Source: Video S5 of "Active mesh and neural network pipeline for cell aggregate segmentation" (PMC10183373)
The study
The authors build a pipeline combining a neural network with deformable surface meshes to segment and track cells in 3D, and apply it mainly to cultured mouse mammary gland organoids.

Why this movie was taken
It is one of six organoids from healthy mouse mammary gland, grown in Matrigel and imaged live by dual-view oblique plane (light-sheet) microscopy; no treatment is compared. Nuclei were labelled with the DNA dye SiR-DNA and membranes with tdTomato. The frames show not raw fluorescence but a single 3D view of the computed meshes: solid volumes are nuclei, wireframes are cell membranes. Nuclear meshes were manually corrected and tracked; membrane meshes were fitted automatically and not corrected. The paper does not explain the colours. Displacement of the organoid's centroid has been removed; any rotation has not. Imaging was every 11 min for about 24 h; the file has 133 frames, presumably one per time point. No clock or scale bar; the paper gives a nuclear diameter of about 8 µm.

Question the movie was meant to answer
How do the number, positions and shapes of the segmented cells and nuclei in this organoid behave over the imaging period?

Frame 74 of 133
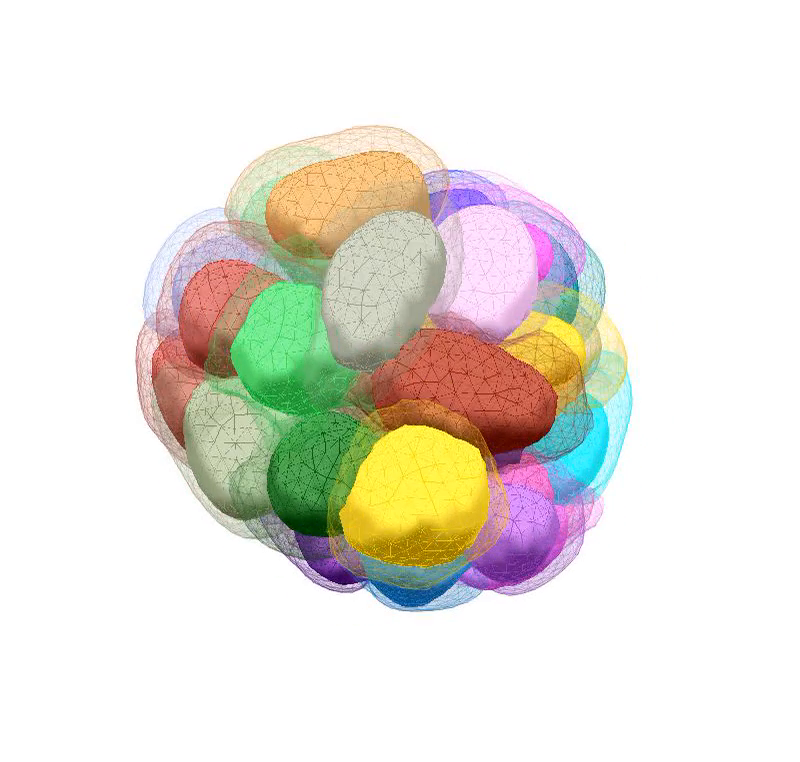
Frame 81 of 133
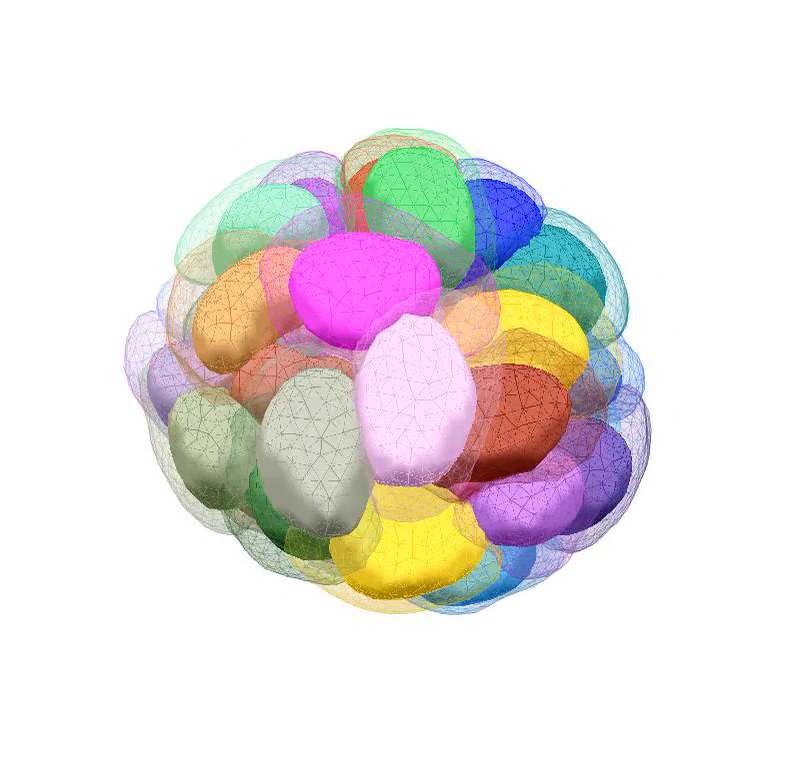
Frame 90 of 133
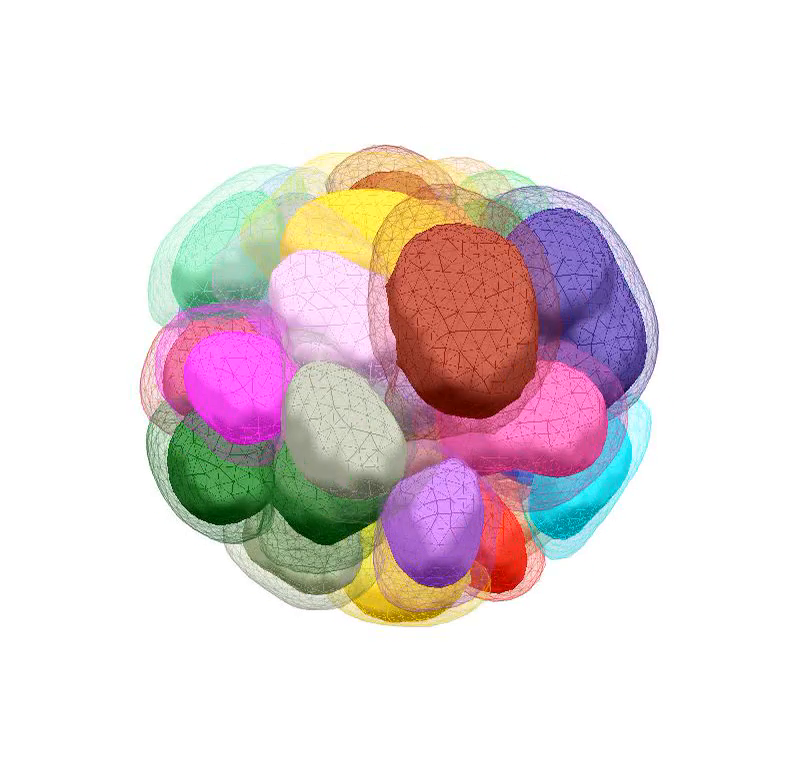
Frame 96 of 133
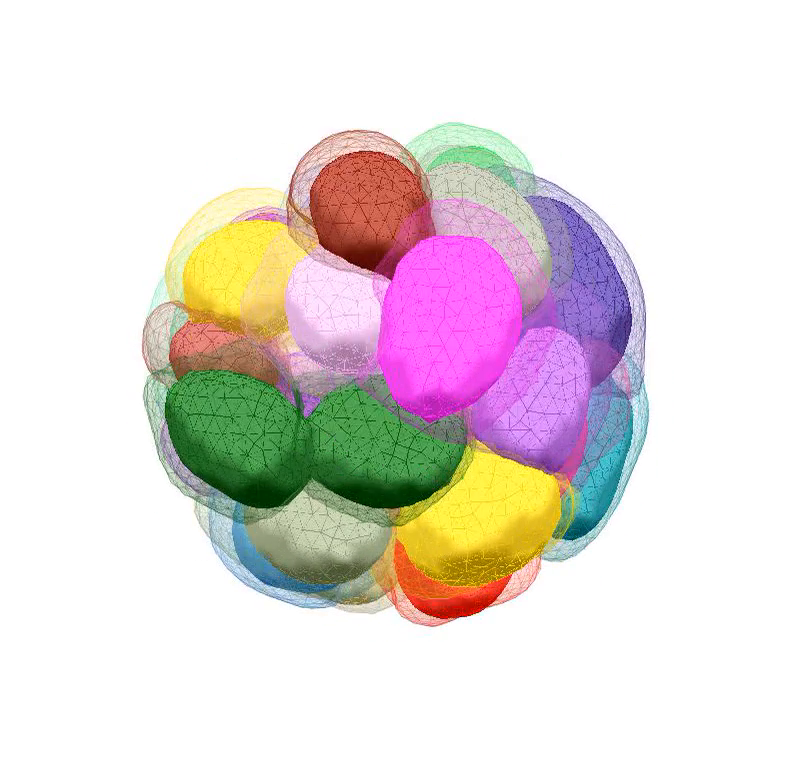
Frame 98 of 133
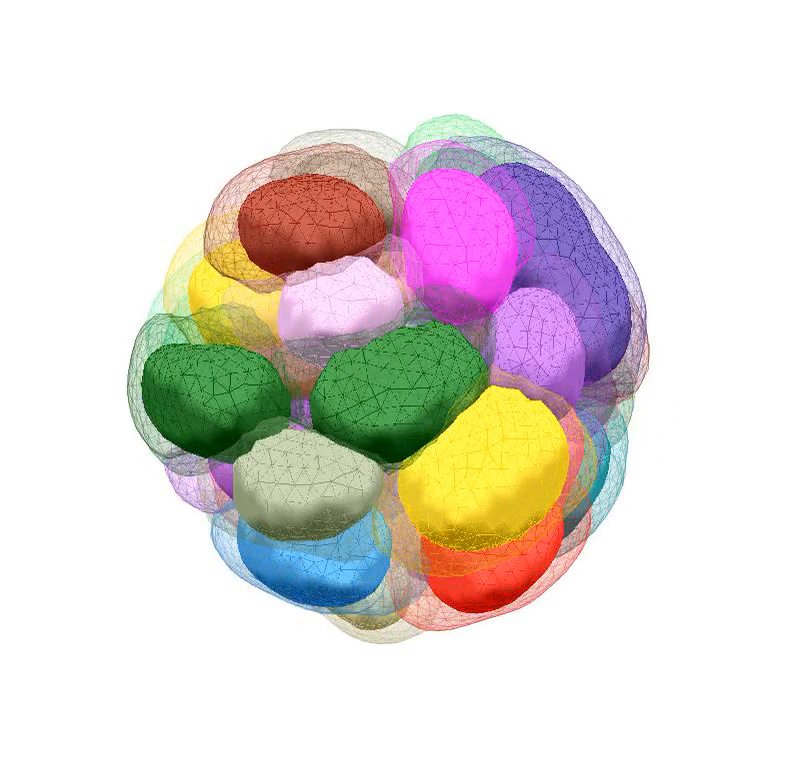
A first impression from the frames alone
The organoid shifts from mostly individual exchange to stronger shared turning. Before about frame 74, neighbouring nuclei take diverging paths and change layers. Later, many move together in broad flows. The notes put the rigid share at about a third early and about 60% later. No treatment was given at this point. Other work shows that mammary epithelial aggregates can rotate, so turning itself is not new. The within-organoid onset, after the last convincing division and with more visible cells, could reflect gradual alignment of cell polarity, basement-membrane build-up or fewer divisions disturbing the flow. The cause is a guess.

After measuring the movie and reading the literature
Breast organoid gradually adds shared turning over a day
In one ball of mouse breast cells, shared turning grew in the second half of a day while the cells kept shuffling past one another almost as much as before; three of five other balls changed in the same direction, only one of them clearly, and the cause was not tested.

The decisive test, rigid fits to full 3D tracks, could not be run: the tracks are not supplied. What follows uses one projection per organoid.

A ball of mouse mammary cells can move in two ways at once: cells slip past each other, and the whole ball turns. The first reader thought this organoid changed from the first to the second. I matched patches on the near face and fitted one rotation of a sphere; synthetic rotations were recovered.

Turning does grow in Movie 5. It explains 27% of squared motion before frame 74 and 43% after, in 7 of 7 settings. The axis is forgotten within three frames early, but half remembered over three frames late; by six frames memory is weak in both. Turning rises from 19 to 34 degrees per hour, while the authors' rotation-followed rendering stays at 20 then 17. Early Movie 5 is thus hardly above that floor, and the final bin loses net persistence again.

Two parts of the claim fail. Individual exchange barely declines: residual speed is level, or 8% lower relative to radius. Turning is added on top. And frame 74 is no switch; breakpoints from 58 to 80 score alike.

Among five other organoids the share rises in three, clearly in one (Movie 6), and does not rise in Movies 1 and 4.

The cause is untested. Division is tempting: this organoid's count nearly levels at about 12.4 h, near frame 68, though it fluctuates late. The three organoids that divide most rotate less coherently, and turning rises in 4 of 4 whose count ever increased and in 0 of 2 that never divided. These patterns were noticed afterwards, and regression to the mean could give the second. Within movies division fails: Movie 3 turns weakly during eight hours of constant count, Movie 2 holds its turning while its count climbs, and Movie 6 doubles its turning with no count change. Literature summarised in a check says blocking proliferation impairs rotation.

The simplest account, at about even odds, is known biology: mammary spheroids rotate stochastically, with axes that hold and then reorient; human mammary organoids rotate too. What is new is only this case.

The source paper pools speeds over time and plots counts. In the passages read it names solid rotation only in video captions. Figs 2 and 6, single time points by caption, were not opened.

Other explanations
1. Fewer divisions, or recovery after a growth phase, lets flow align (about 25%). FOR: Fig. 7B shows Movie 5 rising from 21 to 37 cells by about 9 h and to 38 by about 12.4 h (frame about 68), before F rises. Three organoids with few or no count increases (1, 4, 6) have F 0.53, 0.64, 0.53; three dividing ones (2, 3, 5) 0.36, 0.40, 0.34. The 4-of-4 against 2-of-2 pattern above also fits. AGAINST: 3 v 3 separation is at best p = 0.05 one-sided, noticed afterwards. Within movies it fails in 3: Movie 3 has constant count for 8 h yet F 0.36-0.37; Movie 2 keeps 0.42 in its last 22 frames while its count climbs; Movie 6 rises with no count change. Movie 5's late count fluctuates between 33 and 40, so late divisions are not excluded. PMC9943890, citing Siedlik 2017, says blocking proliferation impairs rotation and division can induce or switch it.

2. Basement-membrane build-up or maturation (about 15%). FOR: cited link of rotation to matrix assembly; 4 of 6 rise. AGAINST: Movies 1 and 4 do not. No matrix channel.

3. Measurement or rendering artefact (about 8%): inner nuclei visible early, growing radius, mesh errors, one view. AGAINST: no rise in mmc11; 13-cell and 20-cell organoids have high F; poorer late matching (good patches 0.81-0.86) should lower F. FOR: assumed depth, different view of mmc11.

4. Passive turning of gel or stage (about 2%): not directly excluded; organoids show different rates and histories.

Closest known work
Nearest opened: PMC10039078 (passages). MCF10A spheroids, 3D nuclear tracks, angular speed and rotational order plotted over time. Same: global rotation mixed with fluctuation and varying in time. Differs: about 100 cells, human line; the passages I read gave no link to division or onset.
What is left as new: only the case, a gradual gain of turning with nearly unchanged residual motion in one primary mouse organoid of 21-40 cells, and an untested contrast across six organoids.
PMC10903482 (opened, passages): human mammary organoids, persistent rotation in alveoli, reversal in 5%. Differs: branched structures.
PMC9943890 (opened, passages): flat T84 colonies rotate while expanding; reports others' finding that division induces and switches rotation.
PMC5474845 (Siedlik 2017): tried, not in the open collection.
PMC4686989: not opened, abstract only.
PMC12680133 (opened, passages): imaging method; no mammary rotation in them.
Tanner 2012 and Wang 2013 (PNAS): known only through citations; not returned by searches.

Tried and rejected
Colour-based nuclear segmentation over-split nuclei and was dropped. Two parallel flow runs failed and were replaced. A sharp switch at frame 74: rejected. Replacement of individual motion by turning: rejected, residual nearly unchanged. A maturation trend common to all six: rejected, as 2 of 6 do not rise; a trend in the other four is not rejected. Pink peanut shapes in frames 112 and 127 as divisions: by eye they look like merges of two neighbouring nuclei followed by relabelling; not tested against raw images. Cell number as the sole driver of F: rejected, 13, 20 and 29 cells all give high F.

